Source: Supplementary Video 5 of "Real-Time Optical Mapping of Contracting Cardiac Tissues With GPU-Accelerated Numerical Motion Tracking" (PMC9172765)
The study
The authors test five GPU-run motion-tracking algorithms on voltage and calcium imaging of hearts and heart cell cultures that contract freely, without drugs that block contraction.

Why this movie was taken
It is the cell culture example. A culture of cardiomyocytes made from human induced pluripotent stem cells is stained with FluoVolt, a voltage dye that brightens on depolarisation, and filmed at 40 frames per second. Tracking uses the Farnebäck algorithm. Two panels run side by side. Early frames: left "Original Recording", right "Motion Compensated" (the same video warped back to a reference frame). Later frames: left "Normalized Original", right "Normalized Tracked", where each pixel is rescaled over a sliding time window (given as 4 s or 6 s), so grey level shows relative change, not raw brightness. The view is probably the paper's 400 × 400 pixel crop. No clock or scale bar is visible in the supplied frames; playback speed is not stated.

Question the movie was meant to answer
How do tissue movement and the voltage signal appear with and without motion compensation?

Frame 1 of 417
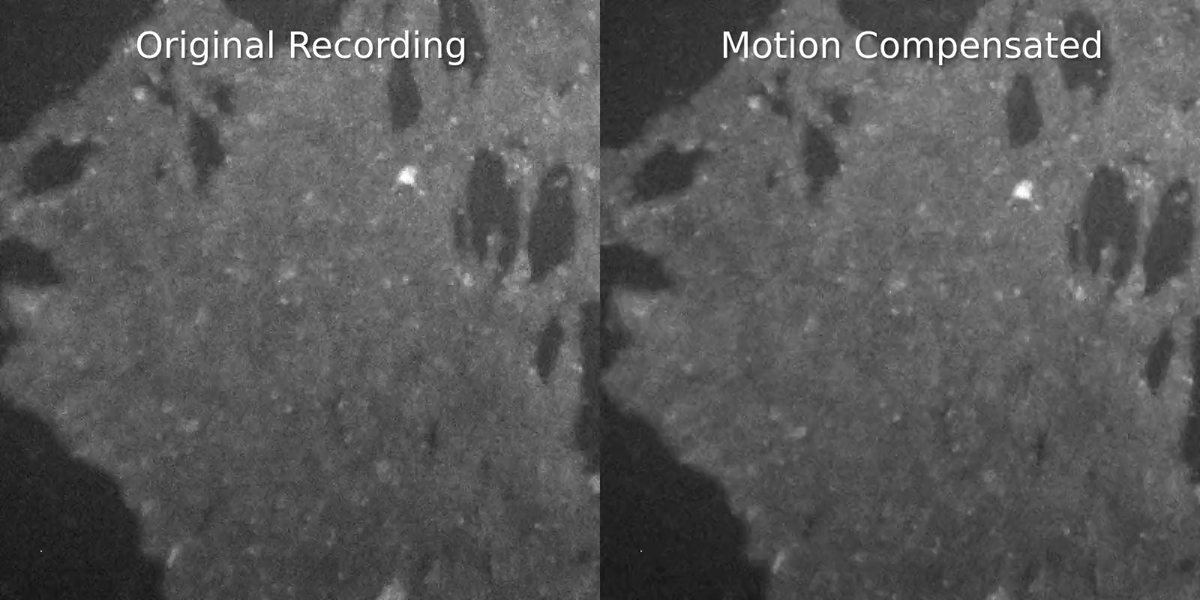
This is a sheet of human iPSC-derived cardiomyocytes whose membranes carry FluoVolt. In such cultures, pacemaker-like cells or a stimulus start an action potential. Sodium and calcium channels depolarise the membrane, and current passing through gap junctions excites neighbouring cells. Calcium entry triggers further release from the sarcoplasmic reticulum, and the sarcomeres shorten; potassium currents then repolarise the membrane while calcium is pumped away. Contraction therefore follows depolarisation, but it also carries stained membrane across the camera's pixels, mixing movement with the voltage signal. The experiment asks whether following each patch of tissue separates the two.

Here the cells form a mostly continuous layer, broken by elongated, dye-poor gaps and ending at cell-free margins. The cell strands between the gaps probably carry tension and force current to detour around them. The layer is already deformed relative to the tracking reference: the bright spot beside the gaps and the gaps themselves sit clearly offset between the recorded and compensated panels, while the lower margin is offset much less. That uneven offset suggests tissue strain rather than simple drift, but one frame cannot say whether the sheet is shortening or relaxing, or whether this or the reference is the more contracted state. Nor does its raw brightness reveal membrane voltage, because staining and cell thickness also vary.

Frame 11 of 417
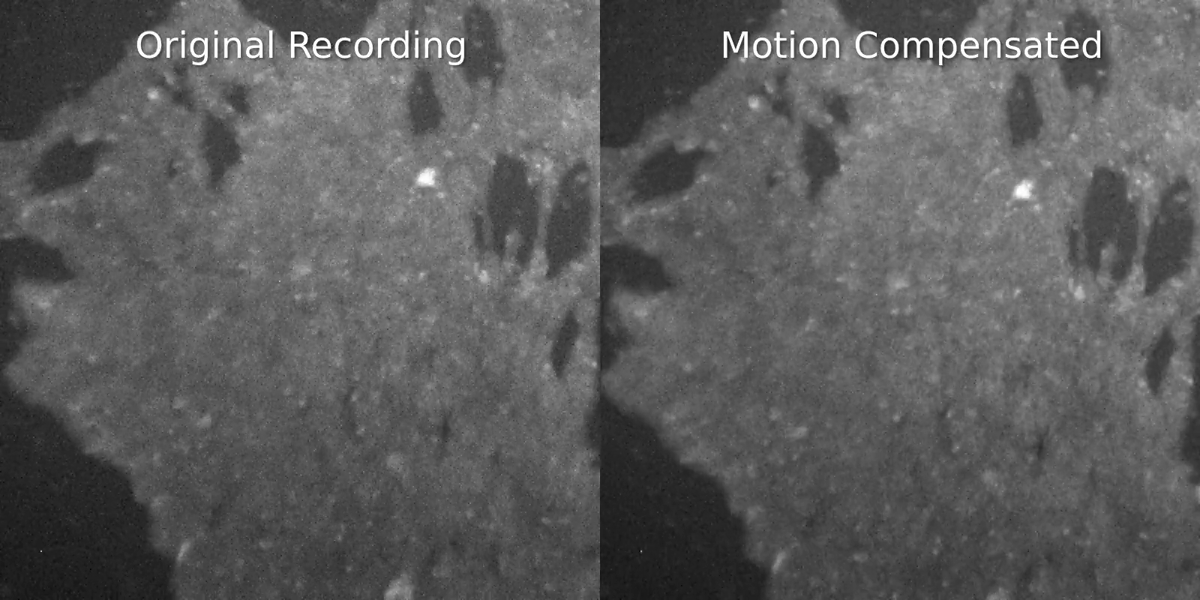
An action potential enters the cardiomyocyte sheet from beyond the upper right and starts a beat. For about the first half of the interval the cells barely move, drifting slightly left as the previous relaxation finishes. FluoVolt in the compensated tissue then brightens by roughly a tenth: in the upper right corner around frame 5, in the upper middle around frame 8 and at the centre by frame 10, while the lower-left cells stay at rest. That order fits current spreading from cell to cell through gap junctions.

Movement follows the first depolarisation within about two frames. Cells around the gaps are pulled rightward with increasing speed, while the lower margin follows by about half as much. Tissue beside the right-hand gaps shortens by a few percent, the large gap shortens along its length, and upper gaps descend slightly as lower tissue rises. The sheet thus converges on the cells excited first, which points to sarcomeres shortening there rather than drift of the dish. The still unexcited cells below and to the left are probably dragged along passively, and a pull by cells outside the view may add to it. The opening state was therefore probably late relaxation.

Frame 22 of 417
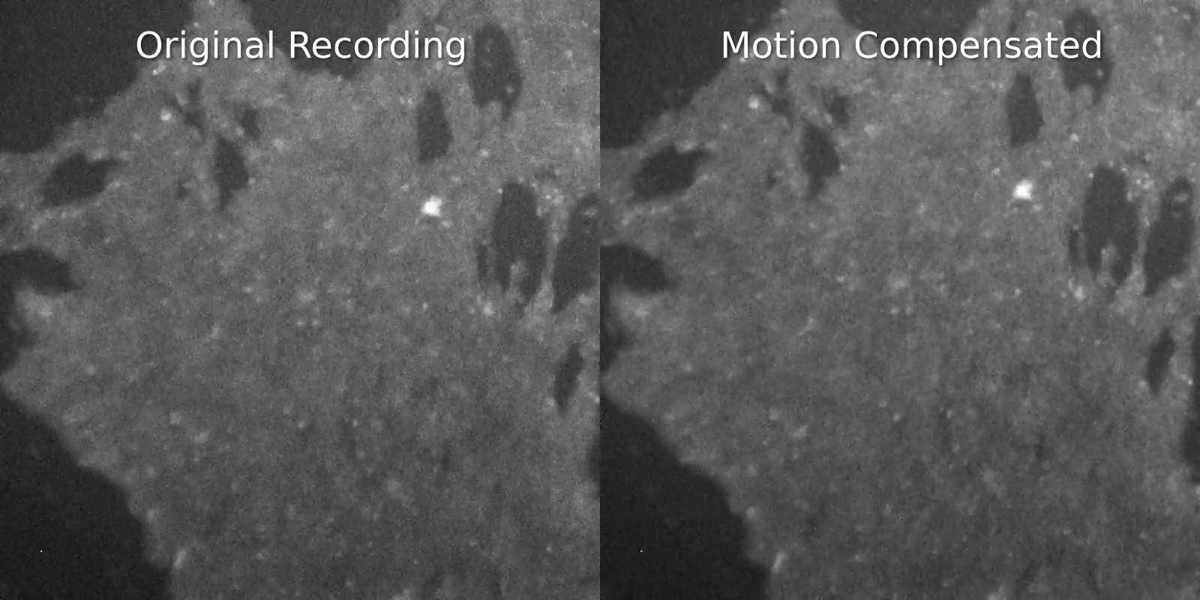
Excitation sweeps into the left and lower cells, and contraction moves with it. FluoVolt has already dimmed in the upper right while the front crosses the centre; it reaches the lower-left margin around frame 15 and the signal is gone everywhere by about frame 20. Each patch stays bright for only about six frames, so repolarisation trails close behind the front.

The sheet makes its largest movement so far, and the axis changes: cells around the gaps are carried mainly downward, fast at first, then slow to a near standstill as the last voltage signal fades, with a hint of rebound. Lower and central cells now shorten by about 6-9% along the gaps' long axis, each region peaking about seven frames after its own depolarisation. Tissue around the right-hand gaps, excited first and already repolarised, is stretched by about 15% in area, and the upper gaps lengthen again. The lower margin first keeps rising, then descends about half as far as the tissue beside the large gap. The change of axis therefore follows activation order: late-excited cells pull on neighbours that are already losing force, though stronger contraction below could add to this.

The tissue passes through the tracking reference, which is probably not an extreme of the beat.

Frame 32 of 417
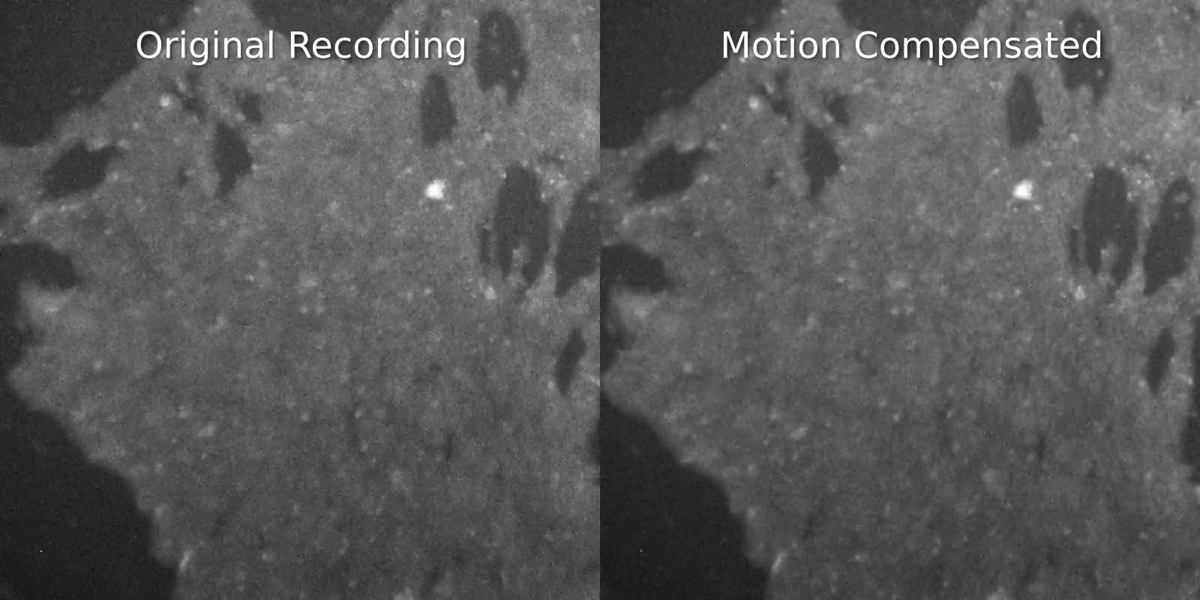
The sheet is now relaxing along the axis of its largest pull, and it does so with its membranes already repolarised: FluoVolt stays at its resting level throughout. Cells around the gaps rise slowly at first, then faster, while the lower margin ends up barely higher, so the compressed tissue between them lengthens again. Central and lower-middle cells are within about 1-2% of resting length by around frame 28. Probably SERCA and sodium-calcium exchange are lowering cytosolic calcium, crossbridges are letting go, and stretched neighbours and matrix are recoiling.

The cells do not simply retrace their path. The whole sheet also shifts slightly rightward, then begins to ease back near the gaps, and ends near the reference height but still displaced to the right. Measured from its relaxed position, that displacement is about twice as large near the gaps as at the lower margin, and tissue around the right-hand gaps stays stretched by some 15% in area. Because the central and lower-left cells have nearly regained their length while everything remains pulled right, the lasting tension probably comes from cells beyond the right edge of the view, although late-relaxing cells near that edge could contribute.

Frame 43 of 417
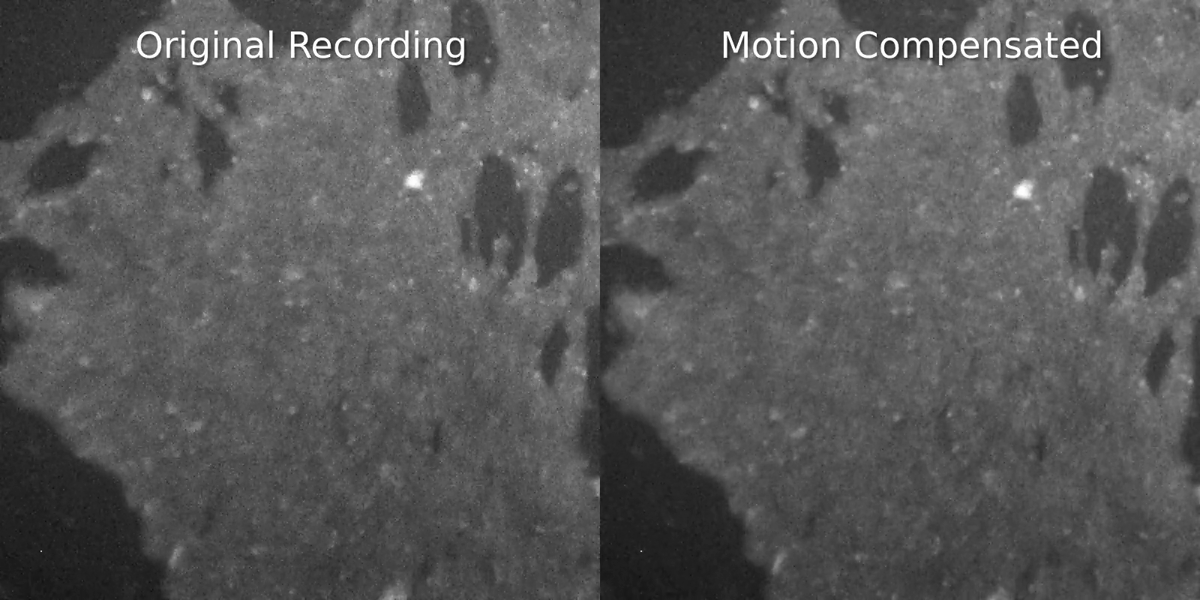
The sideways tension left over from the beat is now released. Cells around the gaps move leftward throughout, slowly at first and then faster, and only in the second half do they also rise clearly. They pass through the tracking reference and end to its left and above it, still moving. This delayed return supports the earlier idea that tension across the sheet outlasts tension along the gaps.

The release is graded: the uppermost gap travels farthest, cells near the upper left margin move less, and the lower margin shifts about half as far as the bright spot. Tissue around the right-hand gaps gives up more than half of its stretch, from about 15% to 6% in area, while the centre, already near resting length, hardly changes shape. The sheet is therefore being let go from its right side. Passive elastic recoil alone would usually slow as stored strain ran down, so this speeding up suggests that opposing crossbridges are still letting go, most likely in cells beyond the right edge, or that cells outside the view are pulling.

Compensated tissue stays registered and FluoVolt stays at rest, so this large movement belongs to the pause between action potentials and is not driven by a new one in this view.

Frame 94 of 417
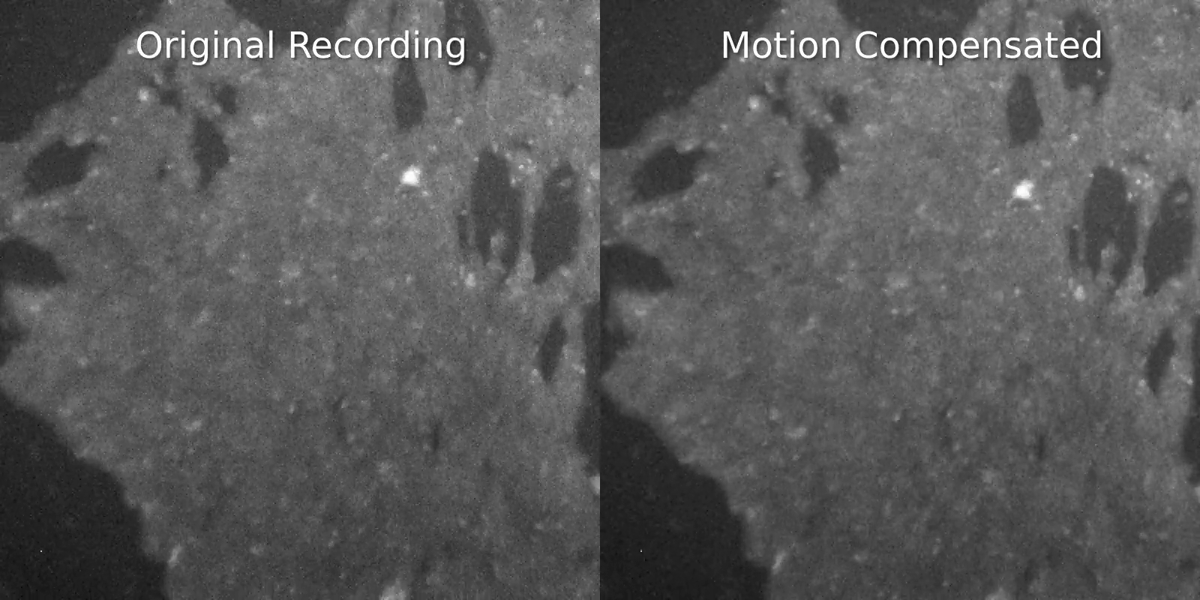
The cardiomyocyte sheet goes through one more complete beat and returns to nearly the same mechanical state. From near its far left, upward position, tissue around the gaps is drawn right and down, then rises while still held to the right, and finally swings back left. The same looping path, with the lower margin again moving far less, suggests that activation order, fibre direction and attachment stiffness repeat from beat to beat. Chance drift would not do this. It also supports the earlier view that the movie opened in late relaxation.

The gaps regain almost the same shape and spacing, with no new tear or lasting stretch, so sarcomere shortening here is balanced by recoil through intact cell junctions and matrix. Pacemaker-like cells or pacing could set this rhythm; two beats cannot distinguish them.

FluoVolt in the compensated tissue again brightens first in the upper right, around frame 50 and about 45 frames after the previous wave, and crosses to the lower left by around frame 60. Depolarisation therefore falls at the far-left corner of the loop, one or two frames before the rightward pull, and the signal is gone when the tissue reaches its lowest point.

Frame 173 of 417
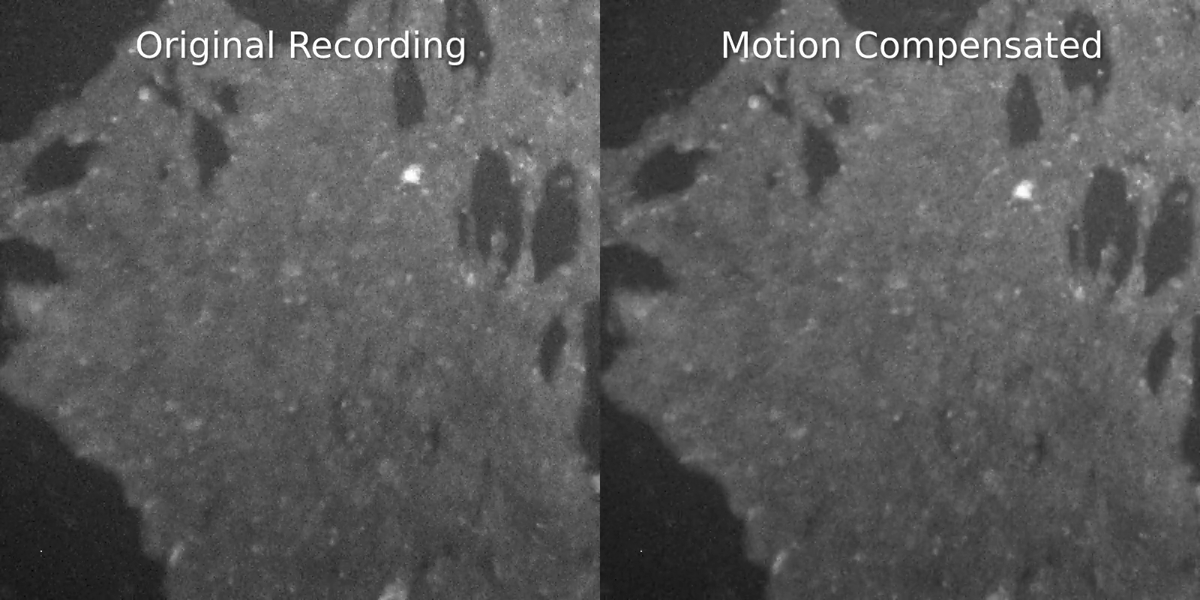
The cardiomyocyte sheet beats twice here, and its rhythm proves uneven. FluoVolt waves enter from the upper right around frames 98 and 131, the first about 48 frames after its predecessor but the second only about 34. That early wave arrives when the cells have swung little more than halfway back to the left and tissue near the right-hand gaps is still stretched by about 5%. Such variation is unlike steady pacing and fits a spontaneous source; variable beat intervals are usual in stem-cell-derived cardiomyocytes (PMC6773847).

The early wave keeps the same route but takes about a tenth longer to cross the sheet, while each patch stays depolarised for about the same six frames. Probably sodium channels had less time to recover, which would slow conduction; changed pacemaker output alone would not. The contraction is not weakened: lower and central cells shorten by as much as before, so calcium stores were probably refilled in time.

Both beats pull cells near the gaps right and down in about twelve frames and let them rise over roughly 16 to 24, as expected if calcium release recruits crossbridges faster than calcium removal frees them. The leftward release again comes last. By the end the sheet is back at almost the same state, with gap shapes, spacing and margins preserved, so junctions and matrix withstand repeated loading without visible tearing.

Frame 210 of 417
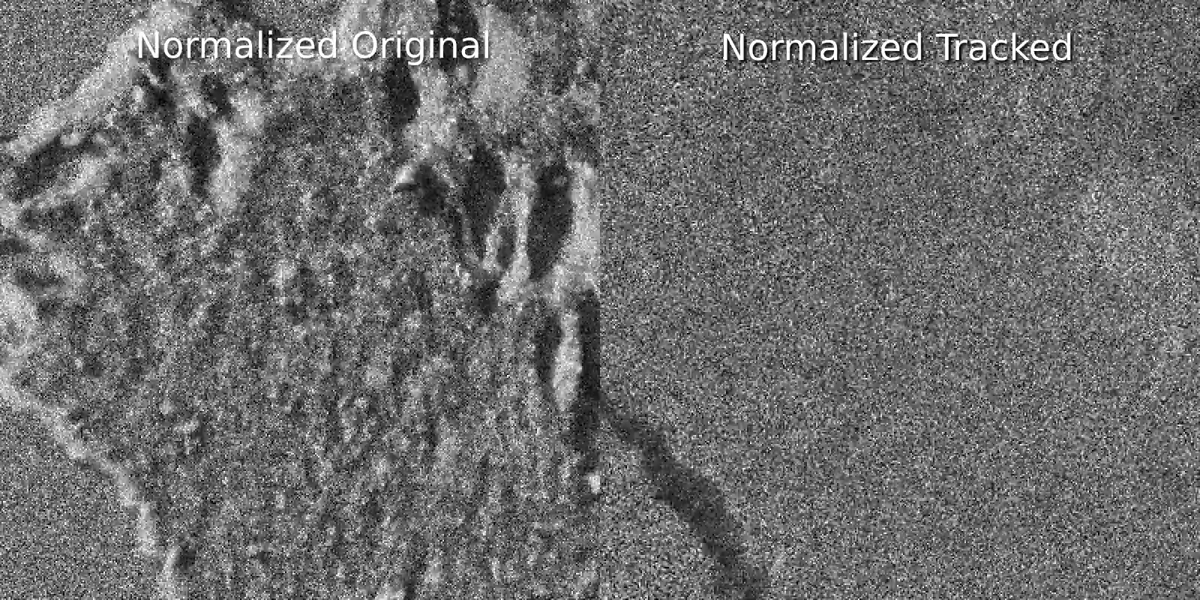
The cardiomyocyte sheet makes another beat before the view changes. FluoVolt brightens in the upper right around frame 174, about 43 frames after the early wave, and the cells near the gaps are pulled right and down, reaching their lowest point around frame 189. By frame 209 they have risen but are still held rightward, with tissue around the right-hand gaps stretched by about 13%.

The display then switches to relative change and starts again from the beginning of the same recording: frame 210 shows the tissue position of frame 2. The jump to the far-left, relaxed position is therefore not a sudden recoil, and the stark new contrast is not a voltage change. In the uncompensated tissue, dark and bright edges pair around the gaps, and stained membrane occupies formerly cell-free pixels along the left margins. The bright spot also lies up and left of its dark trace. All fit the far-left end of the beat loop: movement, not membrane potential.

Tracking removes most of that pattern and leaves a faint brighter patch beside the right-hand gaps. It could be slow depolarisation before the upstroke, or uncorrected motion or illumination; one noisy frame cannot tell. The dark band along the lower-left margin is probably a processing artefact where tissue meets empty dish, not hyperpolarised cells.

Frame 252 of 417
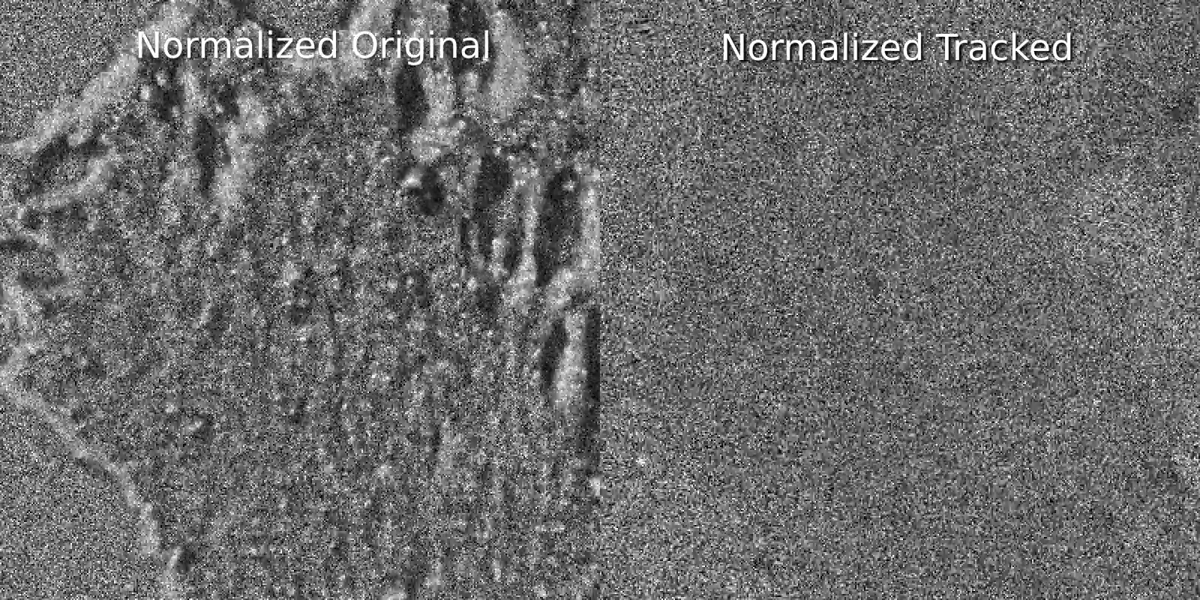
The first beat of the recording plays again, now with its FluoVolt action potential wave standing out in the tracked view. Depolarisation first fills the upper right tissue, then reaches the left and lower cells while the upper right is already dim again, so repolarisation follows behind the front. It takes about ten frames to cross, and each patch is bright for about six. That order fits current passing through gap junctions from a source at or beyond the upper right. The empty dish at lower left does not brighten, and the dark margin band vanishes within a single frame, too abruptly and uniformly for membrane potential.

When the wave is first obvious, tissue near the gaps has only begun shifting right. The main downward pull comes as lower cells depolarise, so the beat's change of axis follows activation order. The tissue is still near peak displacement when the voltage signal has faded everywhere, as expected if calcium and crossbridges outlast the action potential.

The sheet then recoils to near its starting state, and a faint patch returns beside the right-hand gaps. Because it lingers through late relaxation, it may be slow pacemaker depolarisation, residual motion or uneven illumination.

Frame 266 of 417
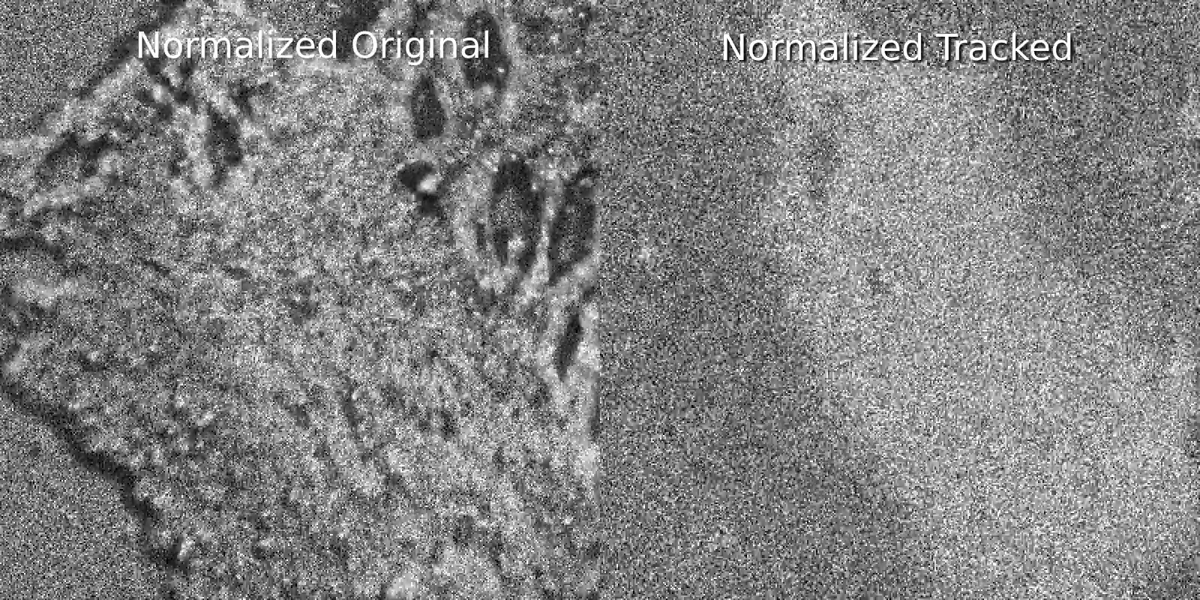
A new action potential sweeps in from the upper right corner, and contraction follows it. The faint patch beside the right-hand gaps lingers without growing until FluoVolt brightens strongly above it and the front passes through. That weakens my pacemaker idea: the source is probably beyond the upper right of the view. Gaps stay darker within the wave, as expected if the signal comes from cell membranes.

The front advances steadily leftward but faster downward, roughly along the gaps' long axis. Aligned cells, with lower resistance end to end, could explain this, although an obliquely arriving front could too. Upper right cells have already dimmed while the central band is bright, so repolarisation trails close behind.

The gaps barely move until that corner is depolarised, then shift right and slightly down. The left margin is drawn rightward before the wave reaches it, so these unexcited cells are probably being stretched passively by contracting neighbours, which explains the beat's rightward first phase.

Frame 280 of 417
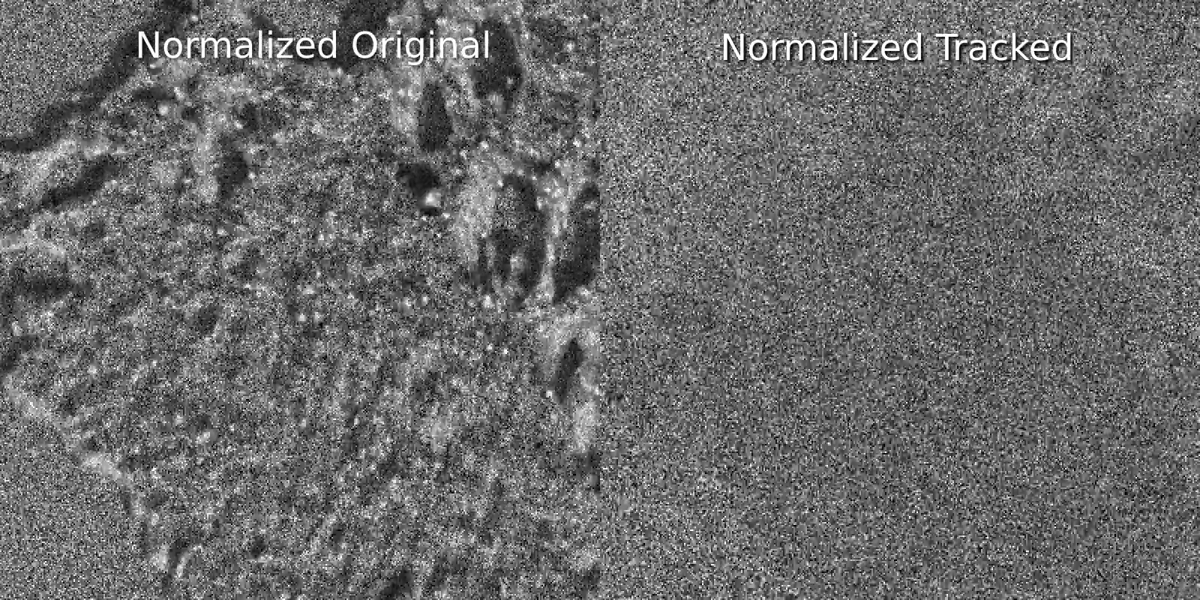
The cardiomyocytes finish firing well before they finish contracting. FluoVolt follows the action potential to the left and lower cells, while tissue behind the front dims, until no clear signal remains about midway through the interval. The wave probably dies at the margin because the dish beyond holds no excitable cells and the cells behind it are still refractory; no re-entry appears.

As the front reaches the left margin, the sheet there reverses: the lower-left edge, drawn inward until then, swings outward over the empty dish, while the upper-left edge withdraws from its dish. This supports passive stretching first, then a downward pull once the cells themselves are activated.

Displacement near the gaps peaks as the last FluoVolt signal fades. The tissue then rises only slowly, still held downward and slightly right. Repolarisation stops further calcium entry, but calcium already released probably keeps crossbridges attached until SERCA and sodium-calcium exchange clear it.

